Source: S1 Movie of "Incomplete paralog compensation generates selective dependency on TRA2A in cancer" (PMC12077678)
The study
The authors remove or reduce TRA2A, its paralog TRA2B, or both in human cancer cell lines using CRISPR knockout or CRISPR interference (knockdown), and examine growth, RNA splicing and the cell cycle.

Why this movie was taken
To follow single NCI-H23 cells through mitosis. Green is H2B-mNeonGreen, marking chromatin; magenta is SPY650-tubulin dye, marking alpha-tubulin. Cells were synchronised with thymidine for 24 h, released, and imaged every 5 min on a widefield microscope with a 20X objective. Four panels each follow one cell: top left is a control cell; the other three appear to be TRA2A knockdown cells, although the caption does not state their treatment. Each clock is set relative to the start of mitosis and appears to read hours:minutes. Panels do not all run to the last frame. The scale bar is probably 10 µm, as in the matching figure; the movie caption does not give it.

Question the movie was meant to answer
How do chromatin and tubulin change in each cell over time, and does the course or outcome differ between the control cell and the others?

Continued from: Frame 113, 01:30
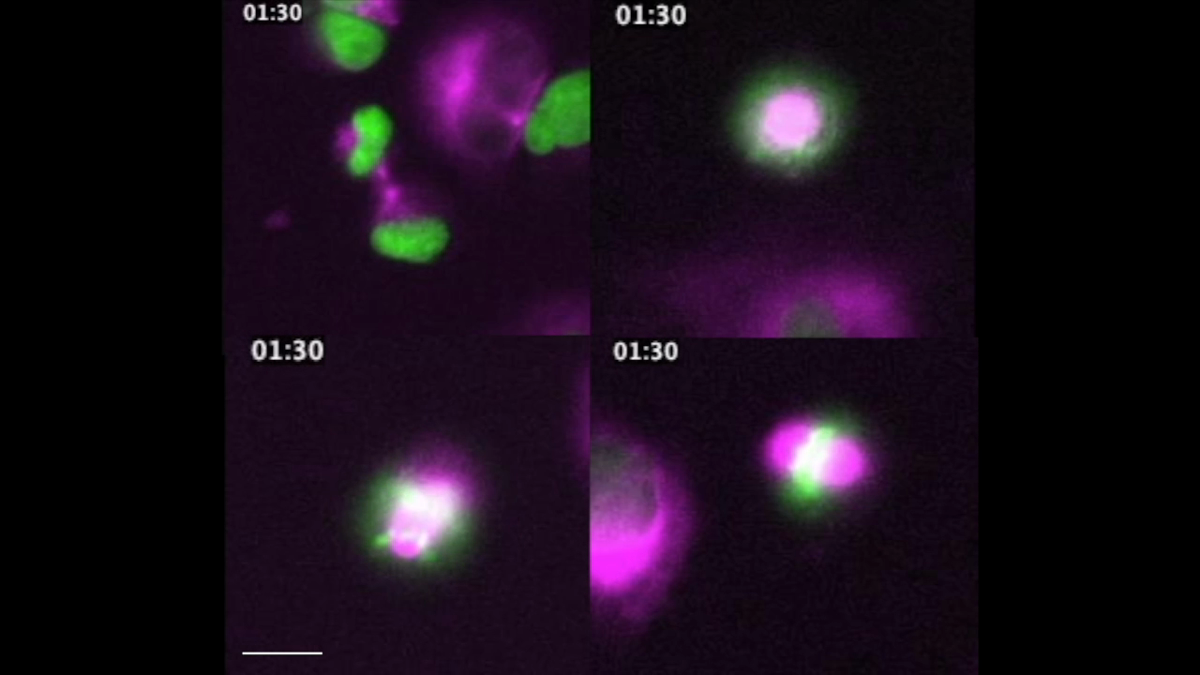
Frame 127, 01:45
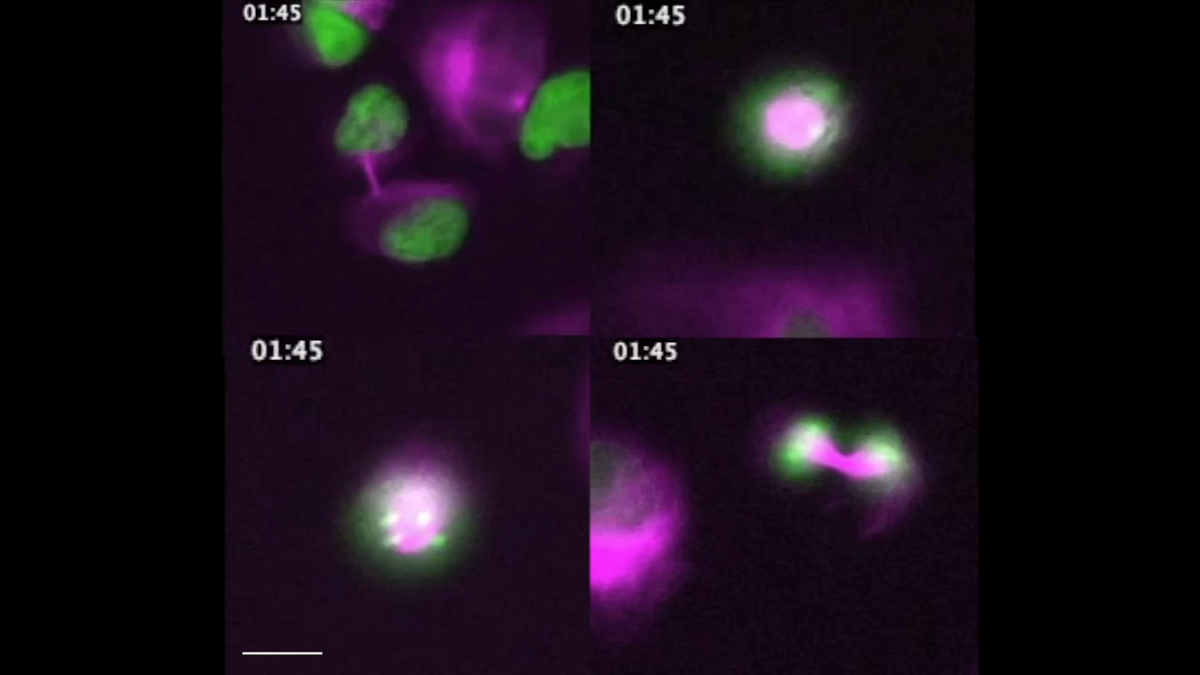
The lower-right presumed knockdown cell has now satisfied its checkpoint and separated its chromatids. Its single plate becomes two sets by 01:35, with H2B haze between them, either trailing arms or out-of-focus chromatin. By 01:40 two compact sets flank a broad, striated midzone with no clear laggard, so the haze was not a lasting bridge. By 01:45 that midzone is a dense, bent rod, probably squeezed by the furrow. Anaphase began about 70–75 minutes after probable envelope breakdown, against 45–50 in the control, yet the later steps run at about the control's pace. In this cell, the extra time was therefore spent before anaphase.

The lower-left cell now shows several H2B spots around its tubulin as the spindle turns more end-on, strengthening the case for multiple uncongressed chromosomes. The top-right cell keeps its halo, with chromatin shifting at its rim. Neither has entered anaphase, about 80 and at least 95 minutes after breakdown.

The control daughters' nuclei have enlarged and become finely textured, now clearly decondensing; their thin tubulin bridge persists.

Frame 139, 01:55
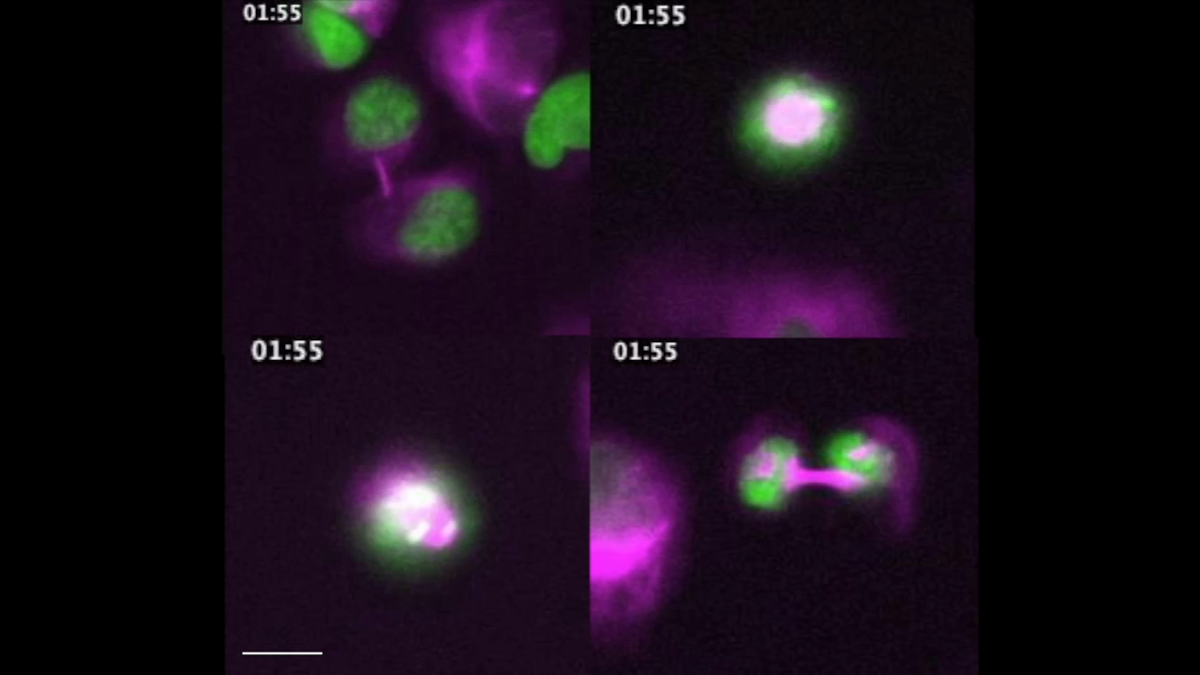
The lower-right presumed knockdown cell is moving through telophase, rebuilding two nuclei around a narrowing midzone. By 01:50 each H2B mass spreads and becomes lobed, with tubulin in its hollows, as in the control daughters about 20 minutes after anaphase. By 01:55 the bent midzone rod is a straighter, waisted bridge, probably furrow-compacted microtubules, and tubulin now curves around the outer sides of the daughters as cytoplasmic arrays regrow. With no H2B visible along the bridge, this exit looks normal once anaphase has begun.

The lower-left cell remains before anaphase about 90 minutes after probable envelope breakdown. As its spindle turns back from end-on, the spots seen around the tubulin at 01:45 resolve into a main chromatin mass and a couple of bright bodies at one pole. This again fits polar, uncongressed chromosomes sustaining the checkpoint. The top-right halo persists, at least 105 minutes in.

The control nuclei round up further; their bridge is thinner and dimmer at its ends but not clearly cut.

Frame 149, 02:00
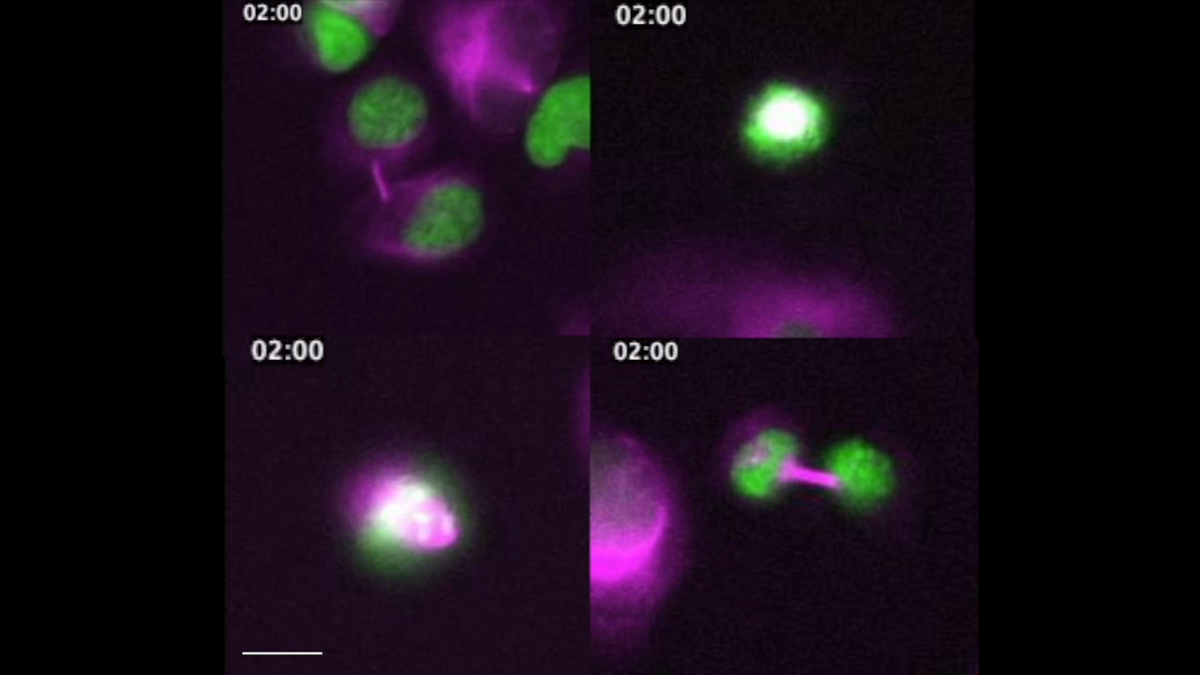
One daughter of the lower-right presumed knockdown cell abruptly loses its cytoplasmic tubulin about 25 minutes after anaphase onset. The arc that curved around it at 01:55 and the tubulin in its hollow are almost gone by 02:00, while its sister and a neighbouring cell keep theirs, so dye fading or a field-wide focus change is unlikely. Its H2B has filled out into a round, granular nucleus, consistent with decondensation and envelope assembly, but a healthy early-G1 cell should be rebuilding microtubules. Microtubule collapse, or loss of dye or tubulin from a failing cell, could explain it. The sister nucleus is still indented around tubulin. The bridge has narrowed into a short rod tapering toward the rounder nucleus, probably as its microtubules bundle into a midbody.

The top-right cell is also changing: its tubulin mass and chromatin halo each shrink by about a quarter to a third in five minutes, to less than at any time since the halo formed, and H2B brightens over the core. Real compaction of spindle and chromosomes is likely, though tilt or refocusing may contribute; no anaphase is visible at least 110 minutes after breakdown. The lower-left cell, about 95 minutes in, keeps H2B spots at one pole. The control bridge persists an hour after anaphase onset.

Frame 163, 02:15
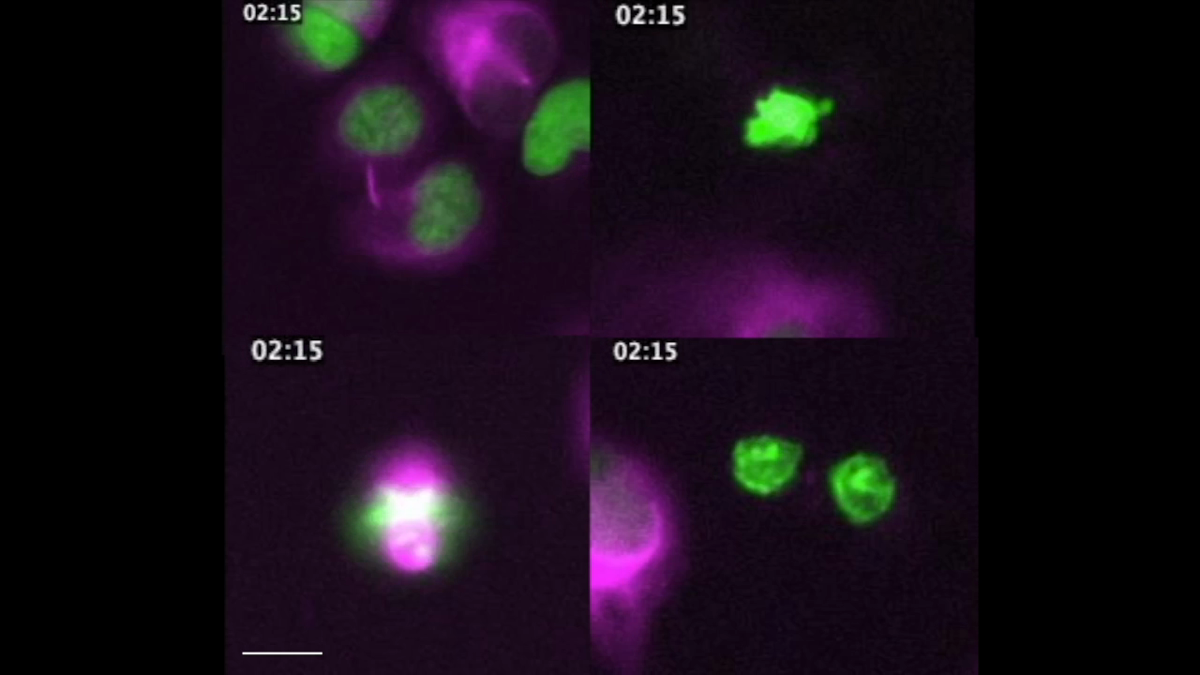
Two presumed knockdown cells are losing their microtubules. In the top-right cell, the tubulin mass shrinks by 02:05 and is nearly gone by 02:15, while H2B stays condensed and becomes a ragged clump with a protruding fragment. About 125 minutes after probable envelope breakdown, its spindle has collapsed without visible anaphase. Slippage into interphase should bring decondensation and a new microtubule array, so death in mitosis is more likely, though unproven.

In the lower-right pair, the second daughter empties of cytoplasmic tubulin by 02:05, five minutes after its sister, leaving only a dot of the bridge, which almost vanishes by 02:15. Shortening of the bridge alone could be abscission, but both nuclei then stop expanding, start to shrink and turn sharp-edged and coarsely ribbed, suggesting abnormal recompaction or early death. My earlier reading of a normal exit is now doubtful. Neighbours keep their tubulin signal, arguing against general dye fading.

The lower-left spindle turns side-on, showing a broad chromatin band between two poles, with H2B-positive spots still near one; it remains before anaphase at about 110 minutes. The control daughters retain tubulin arrays and a thin bridge.

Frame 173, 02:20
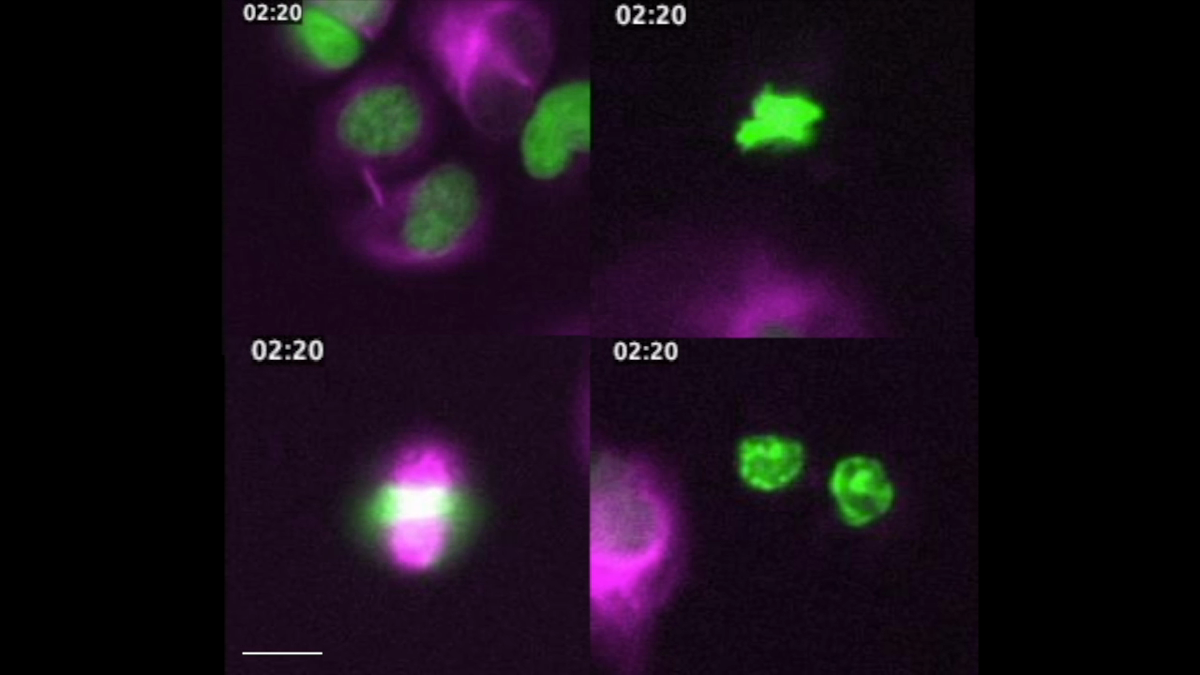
The lower-left presumed knockdown cell may finally be aligning its last chromosomes. Its chromatin tightens from an uneven mass into a straighter band across a spindle now lying almost side-on, and the H2B-positive spots near one pole are no longer distinct. Kinesins such as CENP-E could have carried those polar chromosomes to the equator, though a small spindle tilt could also have moved them out of focus. No chromatids have separated about 115 minutes after probable envelope breakdown, so its checkpoint is probably still active or only now being satisfied.

The top-right cell's chromatin remains a dense, angular clump, slightly more drawn out, with no spindle and no reforming nucleus. Its failure to decondense weakens slippage further and favours death in mitosis. In the lower-right pair, the last tubulin dot between the daughters is gone, but their nuclei stay coarsely ribbed, without visible microtubule arrays, so failing daughters remain likelier than a healthy abscission.

The control daughters keep finely textured nuclei and tubulin arrays; their bridge swings but persists, so abscission is still not evident.

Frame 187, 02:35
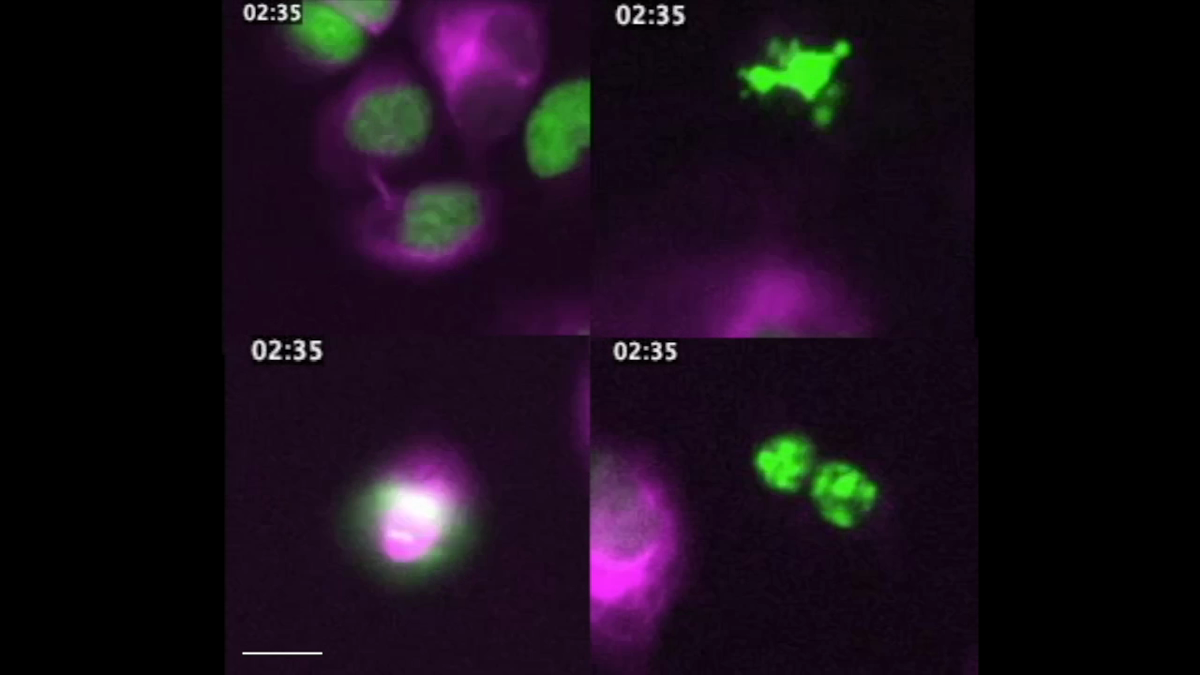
The top-right presumed knockdown cell is now breaking up its chromatin, which makes death in mitosis the strongest reading. One round H2B body pinches off by 02:25, and several surround the angular clump by 02:35. The clump itself stretches from about 10 to 12 µm, if the bar is 10 µm, rather than simply shrinking. Caspase-driven fragmentation and blebbing could do this after prolonged arrest, though no caspase marker is present. Its chromatin never visibly separated into two sets.

In the lower-right pair, H2B condenses further into coarse, bright clumps, and the nuclei draw together until they nearly touch. No tubulin array returns, so the daughters are probably dying and shrinking, although furrow regression could also bring them together without a membrane marker to show it.

The lower-left spindle tilts, and a bright H2B rod is visible again near one pole by 02:30. The alignment suggested at 02:20 was therefore incomplete or only apparent: uncongressed chromosomes probably still sustain the checkpoint about 130 minutes after envelope breakdown.

The control daughters retain interphase nuclei and a bent, fainter bridge, still not clearly cut.

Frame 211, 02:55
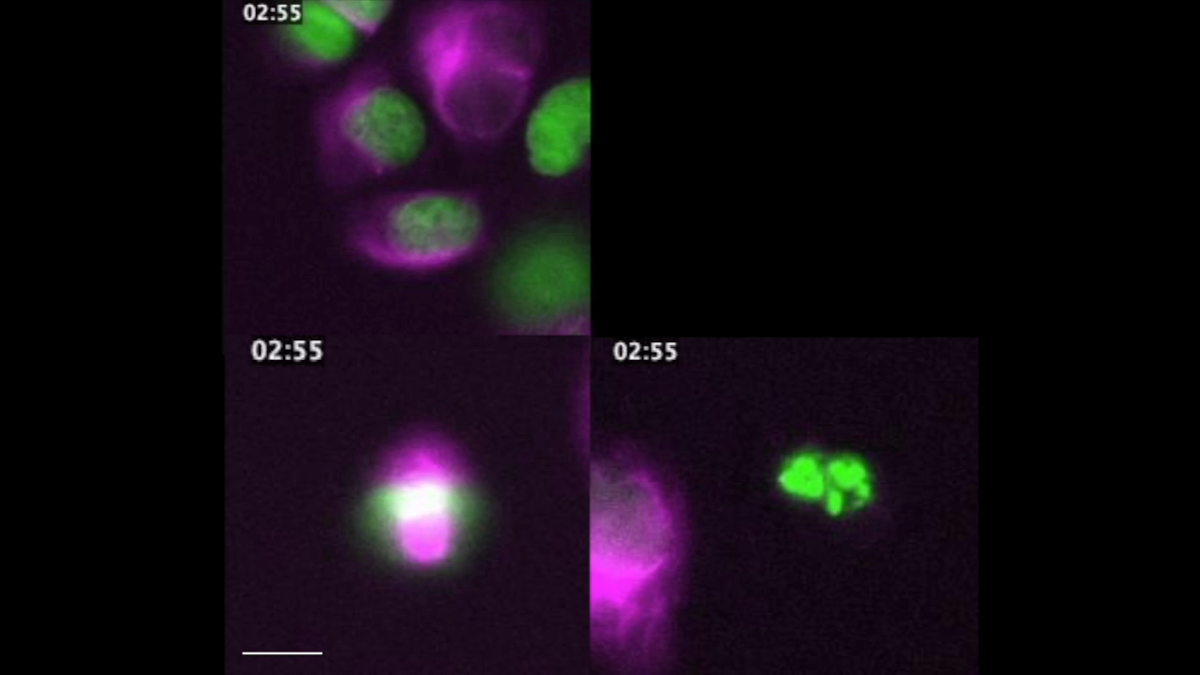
The control daughters have probably separated about 105–110 minutes after anaphase onset. Only a faint tail of their bridge reaches the lower daughter at 02:45; by 02:50 the strand ends free in a clear gap, and by 02:55 it has retracted to a short stub with a faint tubulin focus beside the upper daughter, possibly a midbody remnant. ESCRT-III normally makes this cut, though a thin bridge could also leave focus. Both daughters keep tubulin arrays and finely textured nuclei, unlike the lower-right pair.

In that presumed knockdown pair, the nuclei press together while H2B collapses into larger, smoother clumps; by 02:55 one is nearly solid and the other lumpy, and together they cover about a third less area than at their largest. This pyknosis-like compaction without tubulin strengthens death after division over mere furrow regression.

The lower-left cell stays before anaphase about 150 minutes after probable envelope breakdown. An H2B-positive body persists at 02:40 and a fainter one sits at the pole tip at 02:45; none is distinct at 02:50–02:55, when a broad chromatin band lies across a side-on spindle. Similar disappearances have reversed before, so final alignment remains unproven.

The top-right panel ends after 02:40, its chromatin still a ragged, fragmented clump without tubulin.

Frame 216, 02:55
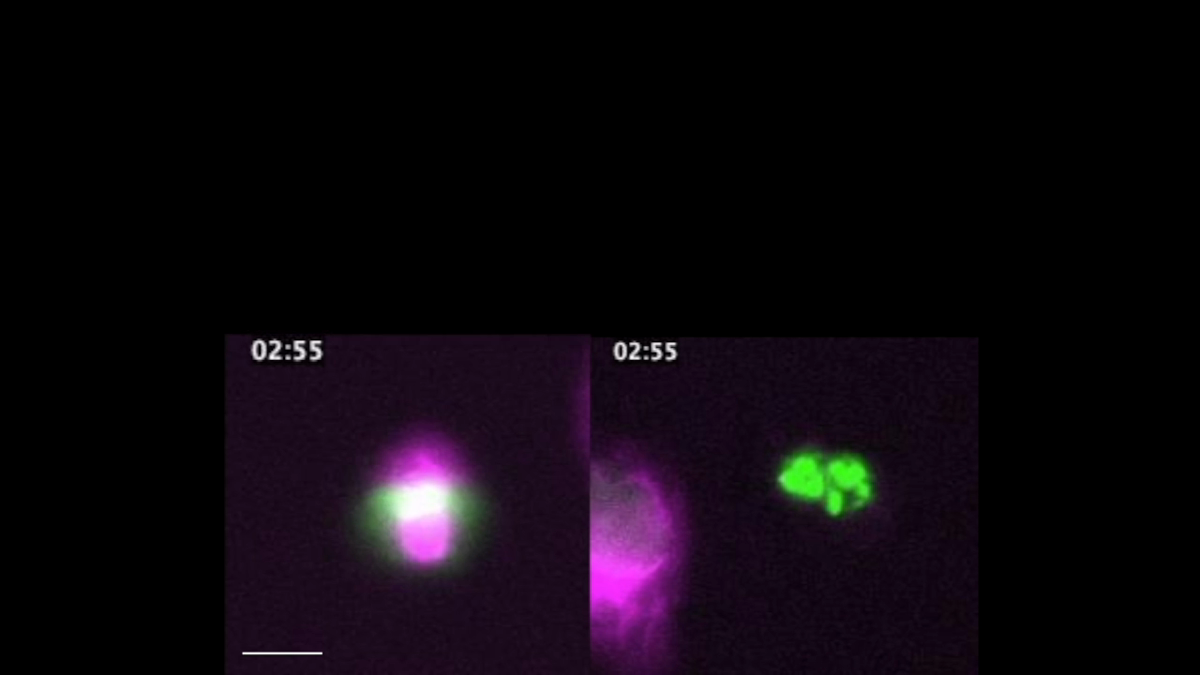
No biological time passes here: the clock stays at 02:55 and the two cells still on view, the lower presumed knockdown cells, are unchanged. The lower-left cell still holds its chromatin band across a bipolar spindle, and the lower-right pair remains compact, clumped H2B without a visible tubulin array.

The control record ends at this point, so its last state is its outcome: two daughters with finely textured interphase nuclei and their own tubulin arrays, about 115 minutes after anaphase began. With nothing further to follow, their separation stays probable rather than confirmed. The missing panel is the end of that recording, not a loss of the cells. From here, the open question is whether the lower-left cell, about 150 minutes past probable envelope breakdown, will divide, slip out of mitosis or die.

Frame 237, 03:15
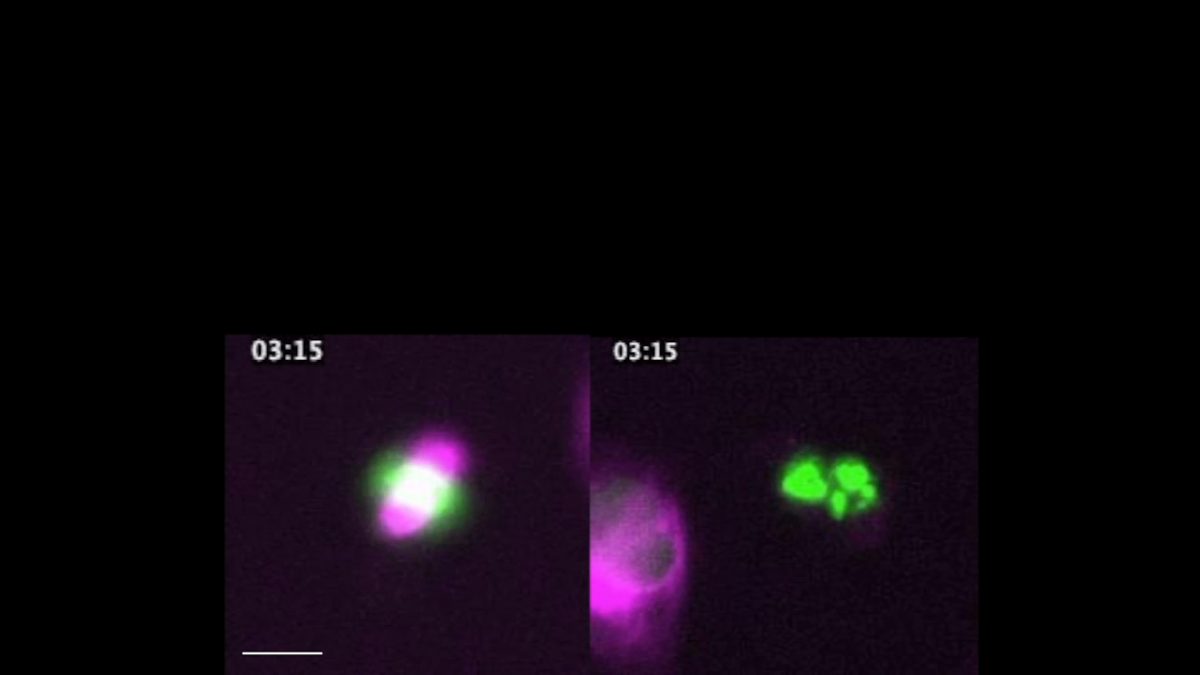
The lower-left presumed knockdown cell is still held before anaphase, about 170 minutes after probable envelope breakdown, more than three times the control's wait. Its bipolar spindle swings by roughly 35 degrees between 02:55 and 03:05, then holds its angle, and the chromatin band turns with it, so the chromosomes remain attached to a working spindle. Cortical dynein pulling on astral microtubules commonly drives such rotation, though whole-cell rolling is possible. At 03:15 the spindle has shifted by about 2 µm, if the bar is 10 µm, and looks narrower but hardly shorter, which fits a change of focus.

No H2B-positive spot is distinct at either pole, so the remaining chromosomes may have congressed, but tubulin overlap and blur could hide one. Persistent microtubules and unseparated chromatin argue against slippage or death so far; a few unattached kinetochores could be enough to keep the checkpoint active.

The lower-right pair stays as compact H2B clumps without tubulin, while its neighbour keeps a microtubule array. That lack of recovery further supports death after division.

